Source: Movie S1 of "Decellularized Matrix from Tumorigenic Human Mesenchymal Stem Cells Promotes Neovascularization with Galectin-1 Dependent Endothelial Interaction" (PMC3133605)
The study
The authors work with clones of a human bone marrow-derived mesenchymal stem cell strain immortalised with telomerase (hMSC-TERT20). The clones differ in how readily they form tumours and how vascularised those tumours are. The authors compare how the clones behave in culture and in mice, and examine the matrix they produce and its interaction with endothelial cells.

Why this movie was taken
It is part of the basic description of how one tumorigenic clone, hMSC-TERT20-BD11, responds to serum withdrawal. A monolayer on culture plastic was switched to serum-free medium at 0 h; no Matrigel or endothelial cells were added. Imaging is time-lapse phase contrast, single panel, with no fluorescent marker; grey levels are optical contrast only. The green clock gives hours without serum, from 0 h to about 72 h. The frame interval and scale are not stated; many consecutive frames are duplicates (1113 frames, about 370 distinct).

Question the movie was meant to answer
What do the cells do, individually and as a sheet, after serum is removed, and when do any changes in division, movement or arrangement occur?

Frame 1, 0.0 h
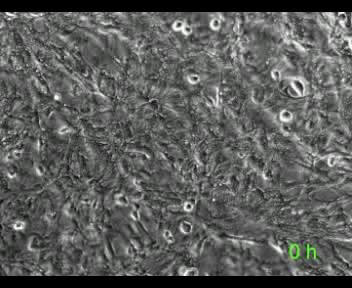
These are human bone marrow stromal cells kept dividing by telomerase, and the BD11 clone has also become tumorigenic. On plastic, such cells spread through integrin adhesions, pull on one another and on the matrix they deposit with actomyosin, and crawl. Serum normally supports this with mitogens such as PDGF, with lipids such as LPA that activate Rho and contractility, and with adhesion proteins. Untransformed stromal cells usually leave the cycle when serum is removed or they become crowded. The experiment therefore asks whether this clone keeps dividing and moving on its own signals, and whether the sheet holds together.

At 0 h the cells form a confluent, crowded sheet, so tightly packed and probably overlapping that few individual borders can be followed. Elongated cells line up in short local tracts, but no single orientation dominates and no cell-free gaps are obvious. Scattered among them are rounded, bright-rimmed cells. One large round cell has a bar across its middle, consistent with a metaphase plate, and a touching round pair may be new daughters, so the culture is probably still proliferating despite its density. Other round cells could be loosely attached or dying, as the small, uniformly bright sphere may be; a single frame cannot separate these. This state reflects growth in serum, before starvation could act.

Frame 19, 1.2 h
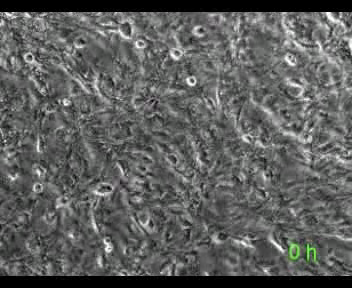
The clone is still cycling and the sheet holds together, as expected so soon after serum withdrawal, since cells already past the G1 restriction point usually finish division without mitogens. The clearest case is on the left side of the sheet, where one cell rounds up, becomes a touching pair of equal round cells, and then loses its bright outlines as the presumed daughters flatten back into the sheet. Mitotic cells round by cortical actomyosin tension and raised pressure while loosening adhesions, and re-spread once they exit.

The barred cell loses its bar and then its rounded form, which supports the metaphase reading, though its daughters cannot be resolved. Other rounded cells also flatten while new ones appear elsewhere, so rounding is mostly transient rather than wholesale detachment. The small bright sphere stays compact, more like a dead cell or fragment.

No gaps or collective realignment appear. The early frames repeat and the clock still reads 0 h, so durations are unreliable.

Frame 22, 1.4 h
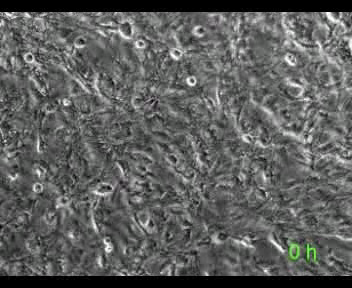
The sheet does not visibly change over this short interval. The rounded cells, including the bright-rimmed ones and the touching pair low on the left, keep their shapes and neighbours, and the elongated cells keep their local alignment without gaps opening between them. Small differences in rim sharpness, such as around the dark-centred round cell at upper left, are no larger than compression flicker between near-duplicate frames, so they cannot be read as a cell rounding up or flattening.

This stillness says little about starvation. The clock still reads 0 h, and probably only minutes or less of real time have passed. Loss of serum lipids could lower Rho-driven contractility quickly, but any such effect is not visible here as retraction or detachment. A fall in division would take longer to show, because cells already committed to the cycle must first finish it.

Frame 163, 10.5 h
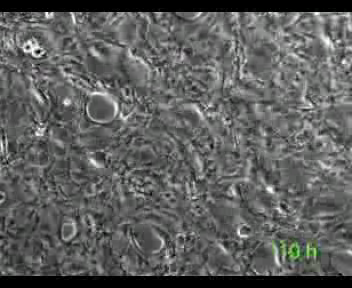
The sheet is starting to open locally while most of it stays continuous. Where irregular, refractile cells sat in the upper left at about 4 h, a smooth patch with a bright curved edge appears by 6 h. It becomes a closed ring by about 7.5 h, then widens slowly. The featureless interior suggests a cell-free hole, its bright rim being cells thickened at a retracting edge; a ballooned cell or fluid blister remains possible. Contractile cells probably pull the margin back after adhesions or cell contacts give way, with tension rounding it.

The response is not uniform: a teardrop opening near the bottom widens from a small feature already present at 1.4 h, so the sheet may not have begun entirely gap-free, while one at lower left shrinks after 6 h.

The clone also keeps dividing. Several cells round up, pinch into touching pairs and flatten, for example at about 3.5, 7.5 and 8.4 h; the clearest, near the upper left margin, rounds by about 10 h and is two cells at 10.5 h. These cells may have been committed before serum was removed. The small bright sphere stays unchanged, supporting a dead cell or fragment.

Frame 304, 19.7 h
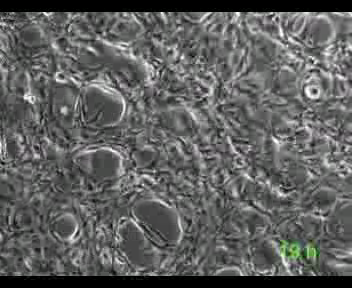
The sheet is now opening at many sites, as its cells thin out in some places and gather into thicker borders and strands in others. The first hole widens slowly, while a second opens just below it by 15 h. The teardrop opening near the bottom enlarges quickly between about 14 and 17 h into two lobes separated by a narrow, straight strand, probably one or a few cells under tension. Smaller openings appear toward the right by 18–20 h, and the lower-left one, which had shrunk, widens again.

Cells lie curved along several rims, consistent with contractile tension redistributed around each gap. A thin process extends into the first hole from about 15 h, suggesting its margin is still exploring; this and the strand make a ballooned cell less likely, though fluid blisters are not excluded.

Division continues while the sheet opens. A round cell near the lower right is a clear pair at 11.0 h. A large oval cell beside the first hole rounds by 13 h and splits into two outlines at 13.6 h that soon flatten. Two cells toward the upper right stay round from about 15.4 h and split at 16.5–16.8 h. The rounded phases last about an hour, as in normal mitosis, so starvation has not yet stopped cells from completing it.

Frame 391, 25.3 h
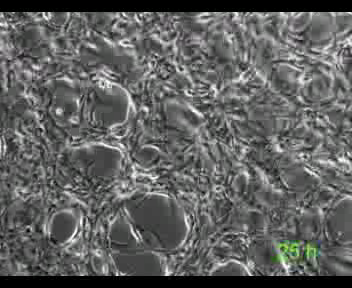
The sheet is remodelling around its gaps more than opening at a steady rate, as cells move, spread and pull along margins they share. The first hole shifts away from the patch on its left without clearly enlarging: its far rim retreats while the near side fills in, and that patch becomes a bounded opening of its own. A small opening beside the second hole sharpens by about 22 h, and others widen toward the right and bottom, while the rounded one near the top right loses definition.

The strand across the lower opening carries a bulge at 21–22 h, probably a cell body moving along it. From 23 h its lower part turns broad and faint, and by 25 h the lower-left lobe is itself divided. A cell is probably spreading a thin lamella across the gap, so the strand is not just a passive tether, although stretched matrix could look similar.

The bright round cell at upper right divides: it is a single ring at 19.7 h, a touching pair by 20.0–20.1 h, and has flattened back into the sheet by about 21 h. No equally clear division follows before 25.3 h, so division is probably becoming rarer.

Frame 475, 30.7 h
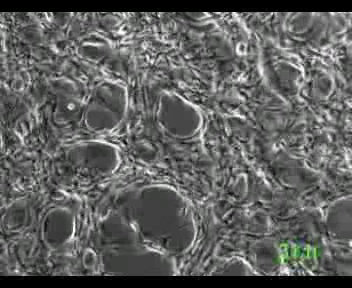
The sheet now opens and refills at neighbouring sites, so its cells are redistributing rather than simply withdrawing. The clearest new gap is in the centre, right of the first hole, where the sheet was a smooth, thin patch at 25 h. Its upper edge thickens at 27–28 h, a complete bright rim forms by about 29 h, and the gap then widens more slowly. A thinned area probably gave way under contractile pull, after which tension rounded the margin. Cells between the two holes lie in parallel strands, consistent with tension along that bridge.

Meanwhile the first hole narrows and faint oblique edges cross its interior, probably lamellae spreading inward. The small opening beside the second hole and one toward the right also lose definition.

In the large lower opening, the dividing strand loses its distinct upper-left end by 31 h, leaving a shorter, bright remnant, so it probably detached and recoiled or spread thin.

Starved cells therefore remain motile, and a few probably still divide. In the sheet right of the new gap, one round cell at 27.1–27.5 h is replaced by two small bodies at 27.7 h, and another leaves a small pair at 29.3 h. A third cell near the top is still round at 30.6 h.

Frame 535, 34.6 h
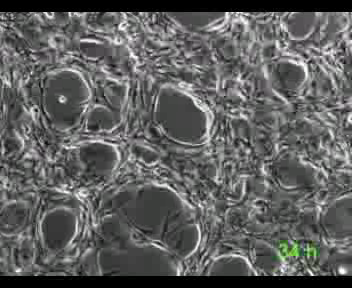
The sheet keeps breaking open in its thinned areas while neighbouring gaps are subdivided, so cells both pull away and re-cover space. The patch left of the first hole gains a sharp rim by about 33 h, then expands quickly into a large, rounded gap by 34.6 h, as expected if weakened attachments give way and tension rounds the edge. The small bright sphere now lies inside it and has drifted slightly, fitting a dead cell or fragment on residual matrix or a thin cell layer; the gap may therefore not be bare plastic. Another gap widens at the top edge from about 33 h.

The first hole is now split into two compartments, and the left part of the second fills in. In the large lower opening, fine lines appear from 31.4 h and partition off its right side, probably processes or tension folds in a spreading lamella. The central gap widens slowly as its upper-right rim becomes thick and beaded, suggesting cells gathering or rounding there.

Division has not stopped. A cell near the top that had stayed round pinches in two at 31.0 h, and the daughters have re-spread, still touching, by about 31.4 h. Completing division this long after serum withdrawal suggests a slow cycle or growth signals other than fresh serum.

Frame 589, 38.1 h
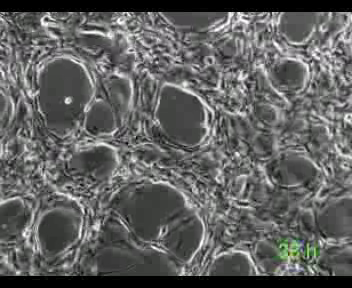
The sheet is concentrating into taut bridges between gaps while cells remake the boundaries inside them. The large left gap has slowed after its rapid opening, lengthening mainly as its upper rim retreats. By 37.6–38.1 h its lower edge loses sharpness and a grainy zone covers the base, probably cells spreading back in. Beside it, the lower compartment of the first hole grows into a tall dome, and the cells between the two gaps are drawn into a narrow, bright wall, as expected under opposing pulls.

The central gap barely changes in area, but its thick, beaded rim smooths by about 36.4 h, so that gathering was transient. A round cell on the lower opening's upper-right rim at 35.3–35.6 h gives way to two smaller bodies at 35.9–36.0 h, which flatten, so it probably divided. Straight strands then become clearer across that opening, and one carries a spindle-shaped body that starts to round by 38.1 h. At least some strands are therefore processes of a spread cell under tension. Toward the right, an ill-defined thin patch gains a closed rim by 37–38 h, and the gap at the lower left edge enlarges, so new opening continues.

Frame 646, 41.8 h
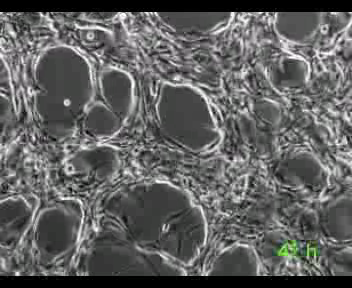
The sheet is settling into a network of cell bundles around gaps, with margins now shifting more than new holes appear. The upper compartment of the first hole, grey and streaked at 38.1 h, clears by about 40 h and expands down beside the lower one, whose dome shortens as their shared wall thins. Cells therefore probably withdrew from the upper compartment, and the three walls meet in a Y, as expected where opposing pulls balance.

The large left gap creeps upward while a small pointed process projects from its left rim. Its hazy base persists without advancing, so the refilling suggested earlier is not confirmed. Elongated cells line up beside it as another gap widens at the left edge. The central gap extends mainly toward its lower right, where a short projection remains, perhaps a lagging attachment or protrusion.

Starved cells can still divide: in the lower opening, the body on the strand rounds fully by 38.2–38.4 h, is a touching pair at 38.5–38.6 h, and re-spreads along the strand by 39 h. Some of the fine lines that multiply there are therefore probably daughter-cell processes; others may be folds.

Small round, dark-centred bodies appear near the top and beside the second hole. The second is a round cell from about 41 h that could be mitotic or dying.

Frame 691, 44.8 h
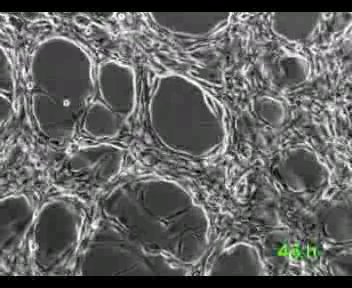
The cells around the central gap are pulling its margin into a smoother, rounder outline as a local anchor gives way. The projection at its lower right shortens and is gone by about 43.3 h, favouring a lagging attachment over active refilling. The left rim also retreats, compressing the bridge beside the first hole into a narrow bundle of parallel cells. Part of the upper-right rim separates into taut strands, and cells above it become more obliquely aligned, probably along lines of pull.

Margins elsewhere keep remodelling. The upper rim of the large left gap retreats further, while a fine curved line reaches inward near its earlier pointed process, probably a thin extension. In the lower opening, the bright remnant shrinks to a node where fine lines meet by 43.8 h, as expected if a daughter of the cell that divided there flattens out with its processes still attached. Toward the right, a small thin patch gains a clearer rim, but a gap above it narrows on its left.

The round cell beside the second hole is replaced at 42.1 h by two dark-centred bodies that elongate, probably another division. It would show that a few cells still complete mitosis, though they are now rare.

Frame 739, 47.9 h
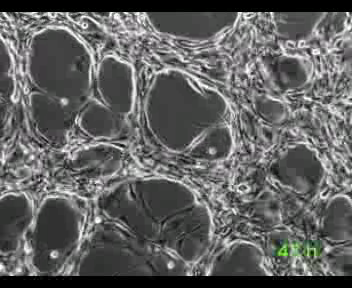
The central gap is being partitioned as its own margin splits, so the smooth outline at 44.8 h was only temporary. At its lower right a pair of strands, probably the two edges of one elongated cell, separates from the rim by about 46 h. The rim behind it retreats outward while the cell lengthens, until by 47.4–47.9 h its fine ends nearly reach a node on the right rim and enclose a small compartment. The cell probably stays anchored at a few points and is drawn out as neighbours pull away, though active extension may help close the span. The upper-right strands likewise project further into the gap as the margin retreats.

A fine extension in the large left gap reaches the small sphere by about 46.3 h, and the lower opening's lines lengthen into a clearer Y, consistent with balanced tension. A gap at the lower right edge gains a sharp rim.

More small, bright round bodies appear, including inside the new compartment from 46.8 h and in the lower-left gap by 47.4 h. They are probably rounded, detached or dying cells; no division is resolved.

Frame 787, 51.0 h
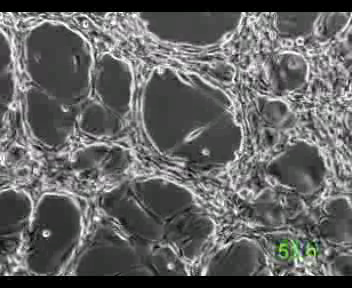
The central gap's margin is leaving individual cells behind as it retreats, tethered across the space by thin processes. By 48.4 h the lower-left end of the elongated cell at its lower right has separated from the bright rim, and from about 49.4 h a faint tail links it to that margin. By 51.0 h its spindle-shaped body lies in the gap with fine processes reaching both sides. The body moves little while the right and lower rims withdraw, so the processes are probably drawn out between persistent attachments, though active extension is possible.

The upper-right strand likewise gains a faint line to the same right-hand node by 49.9 h. That rim then becomes scalloped, consistent with uneven retraction between anchors. A small opening also forms in the sheet just above it.

The round body in the lower-left gap drifts while staying compact, fitting a loosely attached or dead cell. No division is resolved.

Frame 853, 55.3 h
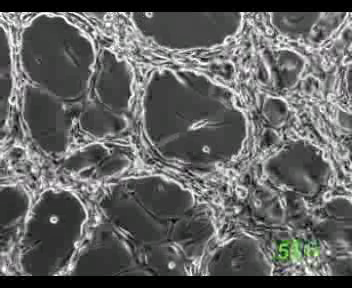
The isolated cell in the central gap is now moving with its tethers rather than staying put. Its spindle body shifts and tilts toward the retreating right rim, its right-hand processes separate into two, and a broad, faint tail still links it to the lower-left margin. This fits unequal pull between persistent attachments, though active migration could look similar.

The sheet's bridges keep tightening. The lower-left gap broadens and its squared top becomes a dome, while a round cell emerges on its right rim from about 53 h. The hazy lower part of the large left gap resolves into a sharper-sided compartment as cells or processes gather at a branching node. Below it, a new slit at about 51.7 h widens to extend a neighbouring opening.

Several rims look more beaded by 55.3 h, perhaps because marginal cells are shortening or rounding. The drifting round body stays compact, and no division is resolved.

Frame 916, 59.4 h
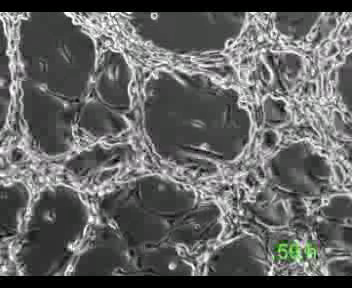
Individual tethers are now snapping as the starved cells keep pulling, with attachments failing quickly after long stretching. The isolated spindle cell in the central gap keeps its faint tail until 58.2 h, with its body shifting slightly right. Within one frame interval, about 12 min, body and tail are gone from the gap, and a compact round cell sits at the upper-right rim, still trailing a short process at 58.3–58.5 h. The cell therefore almost certainly lost its rear anchor and recoiled into that rim, about two rounded-cell diameters away, leaving a faint residue. This favours stretched tethers over steady crawling.

In the large left gap, the dividing strand sharpens, then its left end separates from the wall and sits as a bright knot by 59.4 h, consistent with release and shortening. That gap's upper rim withdraws out of view. The lower rim of the central gap leaves a taut strand behind from about 57.4 h.

Cells beside the widening right-edge gap line up in parallel from about 57 h, and other walls become chains of short, bright cells, fitting tension combined with partial rounding. No division is resolved.

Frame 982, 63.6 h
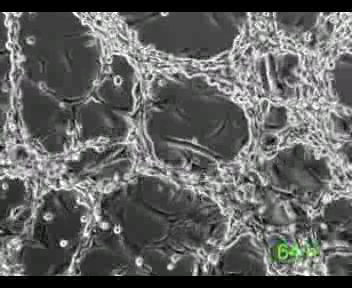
The cells are now losing hold of the network one by one, so failure is moving from whole bridges to individual cells. Beside the wall right of the lower-left gap, an elongated cell with a thin tail rounds up by 60.1 h, and its tail fades as it settles in the opening. A bright cell on that wall sits free in the gap by 60.8 h, and more round cells appear along both sides by 63.6 h. Another rounds up inside the upper compartment of the first hole by about 62.9 h. Loss of adhesion, with or without apoptosis, is likely; blebbing or fragmentation cannot be resolved, and no division is seen.

In the lower opening, the Y and dome-shaped partitions give way between 60.1 and 60.8 h, leaving fine wrinkles. This fits release of a tensed film of matrix or thin lamellae, as do curved folds in the central gap. The strand in the large left gap sags into a smooth arc and stays connected, so its earlier release was only partial. Most thick bridges persist.

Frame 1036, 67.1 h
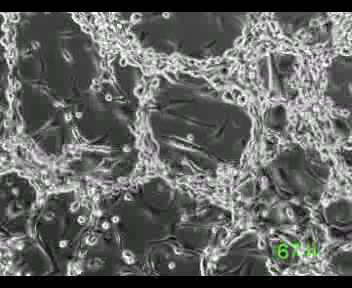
The walls between neighbouring gaps are now failing outright, so the thinner parts of the network collapse while most thick bridges still hold. The sagging arc in the large left gap loses continuity between about 64.8 and 66 h and leaves faint remnants by 67.1 h. The wall beside it shortens to a stub, merging that gap with the first hole's compartments. A round cell with a straight trailing process appears there by 66 h, probably after losing its other attachments. Just below, a thin bundle stays linked to the wall on its right through 66.6 h, then ends short of it by 67.1 h, with a round cell beyond, as expected from sudden release under tension.

The wall right of the lower-left gap breaks up mainly after 66 h, leaving separated round cells. Cells within the surviving bridges also look shorter and rounder by 67.1 h, including a cluster on the central gap's upper-right rim. Adhesion is therefore probably weakening across the culture, perhaps with cell death; phase contrast cannot confirm apoptosis, and no division is resolved.

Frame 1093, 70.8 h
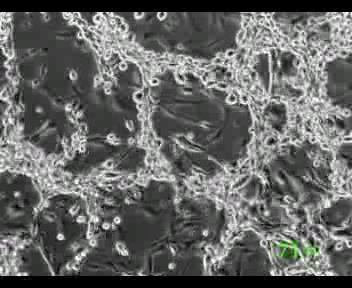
The cells are now rounding up within the network itself, so contacts with their neighbours or shared matrix probably hold them together more than spreading on the plastic does. The clearest case is the stub in the large left gap, where elongated cells shorten from about 68.4 h and become a grape-like cluster of round cells by 69.6–70.2 h. On the thin bundle beside it, a cell swells into a round body by 69.0 h but keeps fine lines on both sides, so the release I described at 67.1 h was probably only partial.

Below, the hazy layer clears, mainly after 69.6 h, as cells draw into taut parallel strands along the bridge, which shows that some tension remains. The broken wall right of the lower-left gap condenses into a narrow chain of round cells. Isolated round cells nearby hardly move, suggesting they are still held by residual matrix. Widespread rounding fits failing adhesion, possibly with apoptosis, which cannot be confirmed here; no division is resolved.

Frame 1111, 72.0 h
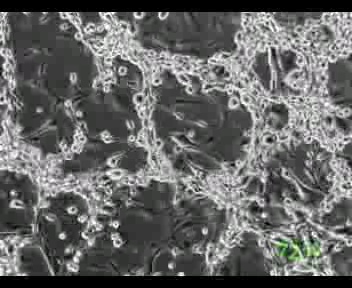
The network survives to the end of the recording, but more of its cells are letting go of flat attachments while their neighbours or matrix still hold them. In the lower-left gap, an elongated cell becomes a compact ring by about 71.6 h, and the wall on its right breaks further into separate round cells by 72.0 h. Nearby, an irregular body becomes a touching round pair by 71.8 h; without a visible metaphase or re-spreading it may be two rounding cells rather than daughters.

Some tension persists. In the gap near the upper right, one straight strand resolves into two from about 71.6 h, with rounded cells gathering beside it, and thin strands become clearer toward the lower right.

Over three days, the starved clone therefore turned a confluent sheet into contractile cords around gaps. Cells divided often in the first 20 h and occasionally until about 38–42 h; after that rounding no longer led to clear pairs that re-spread. Failing adhesion, possibly with apoptosis, probably drives the late widespread rounding, though viability was not measured.

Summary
Adherent stromal cells balance actomyosin pull against their grip on matrix and on each other. When that grip fails locally, a tense sheet retracts and gathers into cords. At 0 h the BD11 clone is a crowded, near-confluent sheet with dividing cells. Through the first 20 h, many cells round up, split into touching pairs and flatten. A rounded opening forms between about 4 and 7.5 h, and many more follow by 15–20 h. From about 20 to 42 h, gaps open, shift, subdivide and partly refill, so cells are redistributing as well as withdrawing; divisions become rare but are still clear at 31.0 and 38.5 h. Smooth gaps cover about a tenth of the field at 31 h, a fifth at 42 h and just over a quarter by 56 h, after which their area levels off. Between 45 and 59 h, bridges narrow and stretched cells or strands detach. From about 60 h, individual cells round up without re-spreading and thin walls break. By 72 h, many rounded cells remain in a coarse network, probably held by neighbours or matrix. Contractility, adhesion and viability were not measured.

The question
The movie answers much of this. Arrangement is clear: the sheet at 0 h has scattered gaps at 25 h, bundles around gaps at 41.8 h, a cord network at 59.4 h and a network of mostly rounded cells at 72 h. Movement is fairly clear: margins retract and gaps remodel from about 6 h, one stretched cell recoils across the central gap at 58.3 h, and rounding spreads after 60 h. Individual migration is hard to separate from passive pulling. Division is frequent to about 20 h, sparse afterwards, last clear at 38.5 h and last probable at 42.1 h. Later divisions could be hidden in the bright cords, so this is not an exact arrest time. Without a serum-fed control, the movie cannot show that serum withdrawal caused these changes.

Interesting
First, a few cells divide 31–39 h after serum removal. In other cell lines, most cells past the restriction point divide and their daughters then arrest, while the rest lose commitment (median exit about 15 h) (PMC10338338); serum-starved umbilical-cord stromal cells mostly arrest in G0/G1 (PMC7238575). The late divisions may reflect autocrine growth signals, a slow cycle or residual serum. I am confident of the divisions, not the cause. A cell-cycle reporter, EdU, and serum-fed and non-tumorigenic clones would test this.

Second, cords form without added Matrigel or endothelial cells, and fine folds persist inside gaps (41.8, 59.4 and 72 h). Tension and a residual matrix film may together pattern the sheet. In smooth muscle sheets, contractile forces open holes and blebbistatin slows or blocks the later detachment and clustering (PMC10008632). I am moderately confident of tension, less so of the matrix. Blebbistatin or ROCK inhibition, laser cutting of bridges, traction microscopy, and fibronectin and collagen staining would test this.

Third, many late cells round up yet stay in cords or clusters. Cell contacts or matrix may retain them while substrate adhesion fails, and perhaps support survival. This contrasts with serum-starved umbilical-cord stromal cells, which spread more, adhere more strongly and show no appreciable apoptosis (PMC7238575). The rounding is clear; its cause and the cells' viability are not. Caspase and viability dyes, cadherin or integrin blocking, and adding serum back at 60–72 h would help.

